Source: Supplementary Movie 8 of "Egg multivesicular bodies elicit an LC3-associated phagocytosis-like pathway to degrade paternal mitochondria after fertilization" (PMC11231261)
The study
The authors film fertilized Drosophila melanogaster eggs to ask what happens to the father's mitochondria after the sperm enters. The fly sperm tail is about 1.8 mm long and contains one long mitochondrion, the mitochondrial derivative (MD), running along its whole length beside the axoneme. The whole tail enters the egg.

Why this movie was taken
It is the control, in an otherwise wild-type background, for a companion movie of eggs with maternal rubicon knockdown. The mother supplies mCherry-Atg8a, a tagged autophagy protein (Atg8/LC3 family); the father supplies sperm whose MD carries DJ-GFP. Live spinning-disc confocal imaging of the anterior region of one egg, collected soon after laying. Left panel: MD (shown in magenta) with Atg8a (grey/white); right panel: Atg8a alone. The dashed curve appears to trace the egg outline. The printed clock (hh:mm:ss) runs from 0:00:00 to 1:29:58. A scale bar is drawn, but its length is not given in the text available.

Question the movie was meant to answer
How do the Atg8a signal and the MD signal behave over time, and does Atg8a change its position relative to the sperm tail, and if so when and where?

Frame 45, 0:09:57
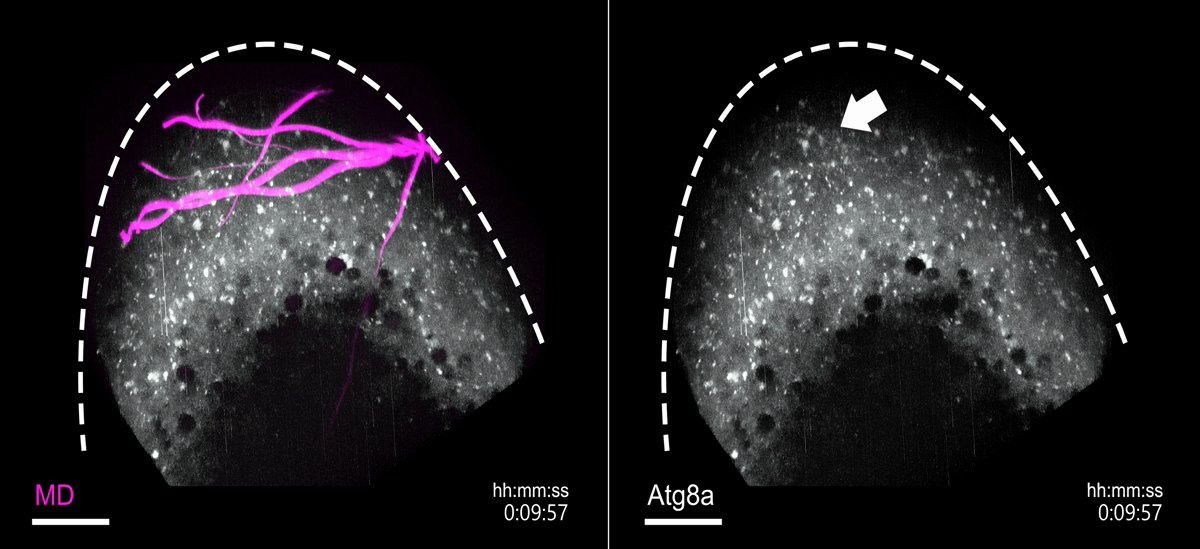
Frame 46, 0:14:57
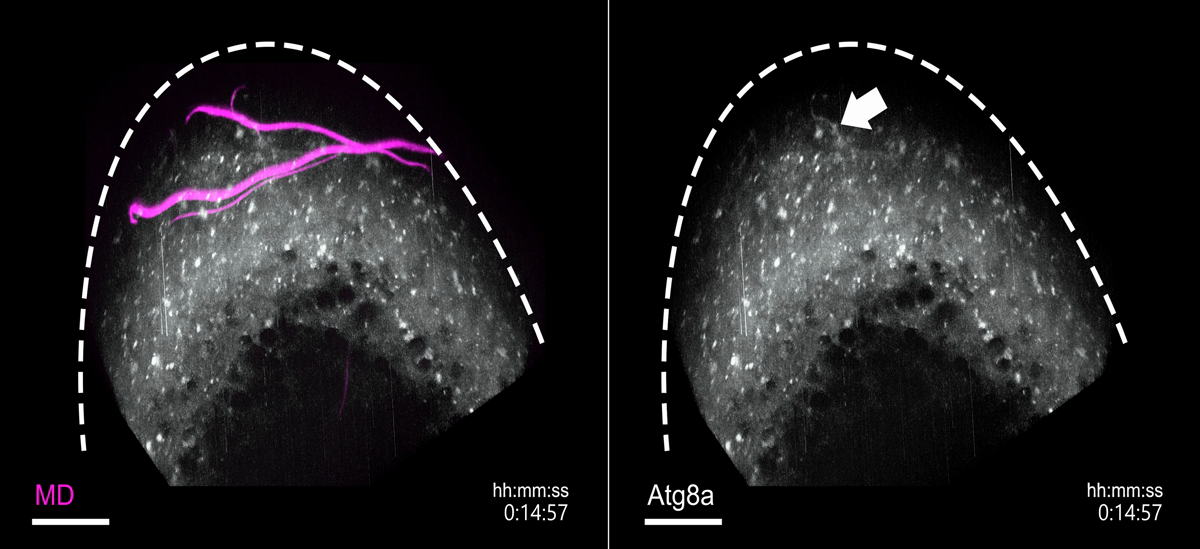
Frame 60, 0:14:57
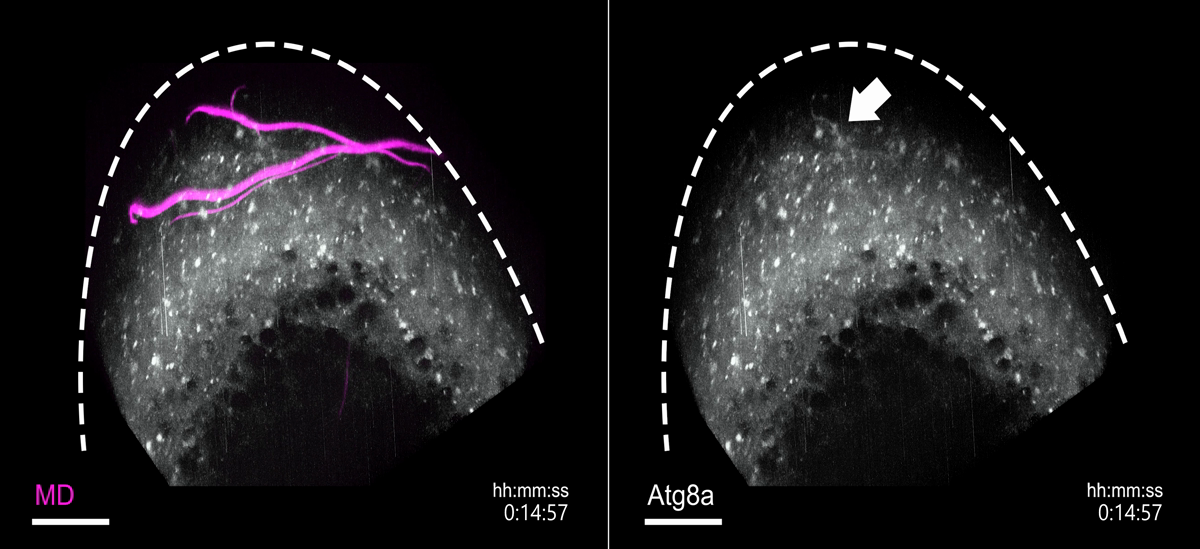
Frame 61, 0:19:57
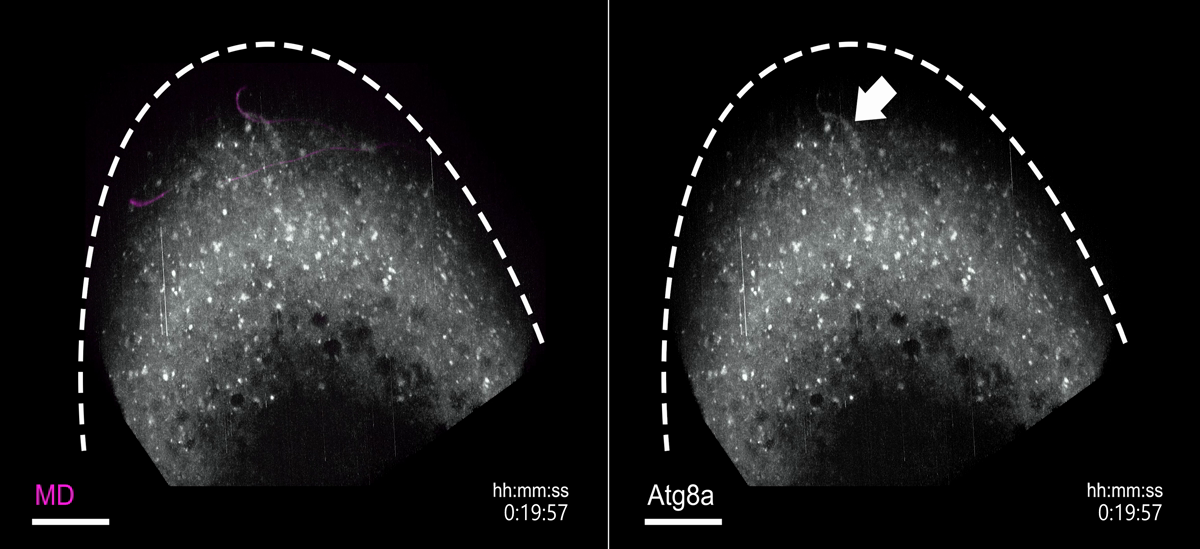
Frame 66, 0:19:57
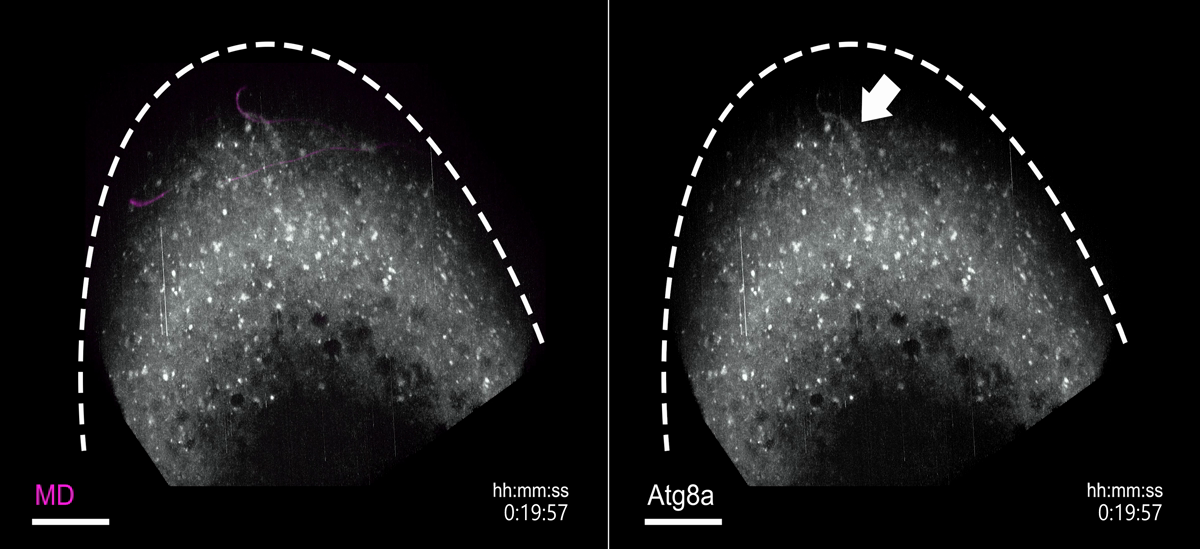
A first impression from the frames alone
DJ-GFP loss is abrupt and nearly simultaneous over separate strands. Seen: smooth, bright strands at 0:14:57 are almost gone one sample later, with no obvious beads or gaps beforehand and only faint, thin remnants along their old courses. Inference: a switch-like event, such as acidification of a compartment enclosing the tail or permeabilisation that releases or exposes the GFP, would dim long stretches together. Piecemeal engulfment should leave a patchwork. Established: GFP fluorescence falls at low pH, so loss of signal need not mean digestion. The yolk border also rearranged in this interval, so a focus change may contribute.

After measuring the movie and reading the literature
Sperm mitochondrion's late signal drop follows piecemeal loss
In one fly egg, nearly all that was left of the father's mitochondrial green signal faded between two images five minutes apart, but more than half of its visible length had already gone piece by piece, so the movie does not show a single switch acting on the whole tail.

The paternal mitochondrial derivative could lose its GFP everywhere at once, as a compartment acidifying around the whole tail might cause, or piece by piece. Two things cannot be tested here and come first: the true speed of the last fade, because the interval contains only two images five minutes apart, and its cause, because there is no pH probe or unclipped data.

The reader's drop is real. Between 15 and 20 min, 9 of 9 visible segments lost over half their peak and 8 of 9 lost over half their length. That step was nearly synchronous, which counts against a purely piecemeal account. It was also faster than anything in the other movies.

It was not, however, the whole story of the tail. Of visible segments, 1 of 7, 3 of 8 and 3 of 9 had already been lost in the three earlier steps, and 61% of visible length had gone before the window opened. Some bright segments vanished within a step while others beside them stayed bright. The thin, tapering strands at 10 and 15 min are the patchwork said to be missing. A single switch for all strands is therefore not supported; a rapid, separate ending for each segment remains possible.

The display hides earlier fading. About half the strand length is clipped until 15 min, while flat-topped cores narrow. My clipping simulation supports this only modestly, since the movie used also has a real late fall.

Other eggs vary. The rubicon-knockdown egg, with the same label and spacing, loses strands in steps of at most about 40% of length. In Movie 2, tdTomato strands dim broadly together but slowly, so staggered loss is a feature of this egg, not a rule. No second wild-type DJ-GFP egg spans the interval.

Focus is an unlikely main cause: remnants remain sharp on their old paths and Methods describe maximum projections. A small display or bleaching contribution is possible, since background tint also falls slightly. Quenching is plausible, as GFP is acid sensitive, but fixed eggs stained with anti-GFP show MD-free axoneme, so protein is eventually lost.

The paper already reports degraded MD within 10-20 min, shows this egg nearly cleared at 20 min, and describes intact, degrading and cleared segments in single eggs. I judge this ordinary staged clearance with a fast end, about 70% likely. Imaging an acid-stable tandem label, unclipped, every 15-30 s would decide.

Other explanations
1) Acid quenching of an enclosing compartment: about 15%. For: near-synchronous last step; GFP is quenched in acidic lysosomes; MVB fraction includes V-ATPase proteins. Against a tail-wide switch: 7 of 24 earlier segment-steps already lost. Weakly against: tdTomato, more acid tolerant (established knowledge), also vanishes; anti-GFP staining shows MD-free axoneme. Those show eventual loss of protein and do not exclude brief quenching first. Segment-wise quenching is untested.
2) Focus or movement: about 7%, or partial contribution. Methods describe maximum projections, remnants stay sharp, and mean Atg8a level is steady, 38.7 to 40.8; but the yolk border moves and no z-stack is available.
3) Release of GFP: about 3%. No diffuse haze (left-minus-right about 0 at 20 min), though dilution could hide it.
4) Bleaching or display change: about 5%. Knockdown egg holds its signal about 25 min at the same spacing, assuming like exposure. Peripheral tint changes 5 to 4 across the step, having been 9 to 10 up to 10 min, and yolk tint 2 to 0: a small contribution is not excluded.

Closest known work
Nearest, opened: PMC11231261 (source): same egg, same loss by 20 min, staged degradation. What is left as new is only the 5-min breakdown of this one egg, including the nearly synchronous last step; no new mechanism. PMC11864615 (opened): GFP quenching in lysosomes, a general principle, not eggs. PMC10990420 (opened): paternal mitochondrial inheritance in Drosophila; no fading kinetics in passages read. Abstract only: PMC4207750 (EGFP still weakly emits near pH 6) and PMC10874384 (worm allophagy). The group's earlier MVB paper (reference 42) was not opened.

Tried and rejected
Over-gain simulation on Movie 2: demoted, because its cliff coincides with a real late fall (84 to 18). Atg8a ridge contrast on the two strands: inconsistent, and the measure was not shown to pick up the Atg8a hook visible by eye, so not counted. Movie 9 pixel counts plateau at 496 px, a constant overlay, so area values are biased; length was remeasured in a smaller box. Flank extrapolation of true intensity was not attempted. GFP versus tdTomato rates not compared: different eggs, gains and ages. Movie 5 dims gradually but ends at 15 min.

